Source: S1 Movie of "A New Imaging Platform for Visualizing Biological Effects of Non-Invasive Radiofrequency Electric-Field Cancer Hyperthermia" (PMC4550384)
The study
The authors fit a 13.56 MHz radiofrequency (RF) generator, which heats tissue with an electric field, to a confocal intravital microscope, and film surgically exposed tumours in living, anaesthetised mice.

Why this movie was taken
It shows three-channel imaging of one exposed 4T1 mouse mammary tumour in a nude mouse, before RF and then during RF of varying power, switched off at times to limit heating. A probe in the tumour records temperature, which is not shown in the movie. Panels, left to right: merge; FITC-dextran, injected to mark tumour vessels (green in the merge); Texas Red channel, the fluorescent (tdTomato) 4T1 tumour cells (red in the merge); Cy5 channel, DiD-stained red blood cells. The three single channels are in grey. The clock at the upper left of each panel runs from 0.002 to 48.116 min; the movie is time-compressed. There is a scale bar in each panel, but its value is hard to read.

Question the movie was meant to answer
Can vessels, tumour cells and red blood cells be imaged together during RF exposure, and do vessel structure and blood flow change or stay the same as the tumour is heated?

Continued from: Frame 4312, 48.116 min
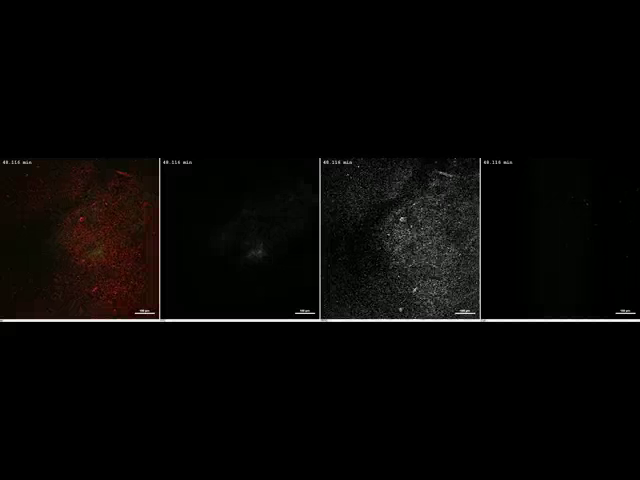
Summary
This 4T1 tumour is fed by tortuous, uneven vessels near its margin. FITC-dextran marks plasma and leaked tracer, while sparse DiD-labelled red cells show which vessels contain blood and whether it moves. At 0.002 min, winding lumens look dim among dextran-rich patches. The same S-bend vessel, hairpin and broad branching vessel can be followed in clear views from about 11 to 15 min onward, the main vessel roughly 55 to 60 µm wide if the scale bar is 100 µm. The dextran-rich rim peaks near 10.6 min, then the rim and interstitial patches fade steadily while the lumens hold their signal, so that by 38.564 min lumens dominate.

Red cells are replaced between views five seconds apart until about 44 min. They then slow, and by 46.6 to 47.0 min 70 to 80 per cent stay in place, so flow has nearly stopped in the vessels still seen.

Vessels repeatedly disappear, as at 6.427 min, then return in the same layout, so a domed tissue moving through focus explains this better than shutdown. Breathing and heat expansion cause such losses in similar RF imaging (PMC4927593). Clumpy tdTomato signal, probably tumour cells, appears briefly from 39.5 min and most strongly near 46.3 min, when the plane cuts deeper. Vessels are clear at 47.94 min but nearly gone by 48.116 min, probably from defocus.

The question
The movie answers this partly. Vessels and red cells can be imaged together repeatedly, as at 0.002, 14.636 and 38.564 min. Tumour cells are recorded less convincingly: the tdTomato channel is mostly grain, with clumpy signal at 39.5, 40.98, 45.6, 46.3 and 47.76 min, largely when vessels are out of view.

The larger vessels keep their layout up to 47.94 min. The main vessel's width is steady to about 38 min and perhaps a tenth to a fifth smaller at 42 to 44 min, which a shallower section could explain. Flow continues for about 44 min and then almost stops. In the study's S2 movie, heating to 48-50 °C was followed by vessel signal that faded and did not return over the next five minutes, so late thermal stasis is plausible here. Without RF timing, power or temperature in this movie, and without an unheated control, it cannot be tied to heating.

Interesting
1. Red cells stall between about 44.6 and 46.6 min while vessels still hold tracer. Strong heating is known to reduce tumour flow and cause vascular collapse (PMC6356970), but failing circulation, deep anaesthesia or pressure from the coverslip could do it. Confidence that flow stopped in the visible vessels is fairly high; confidence in the cause is low. Aligning the temperature and power log with the red cell movement, recording pulse, and imaging an unheated vessel and a sham mouse would tell.

2. Dextran contrast reverses: the patch beside the S-bend falls to about a quarter of its level after 10.6 min and the rim to about an eighth, while the main lumen changes little from 12 to 43 min. Leaked tracer may clear, or bleach because it sits still while flowing plasma is renewed. Confidence in the change is high, in its cause low. Imaging rarely in one field and often in another, with blood sampling, would separate clearance from bleaching.

3. A slender side branch, visible at both shallow and deeper views at 40.5 and 40.7 min, is missing from about 41.4 min, before the larger vessels stall. Small branches may fail first, but confidence is low because depth could explain it. Motion-corrected fast z-stacks with red-cell tracking, through logged RF on/off cycles and sham exposure, would test this.

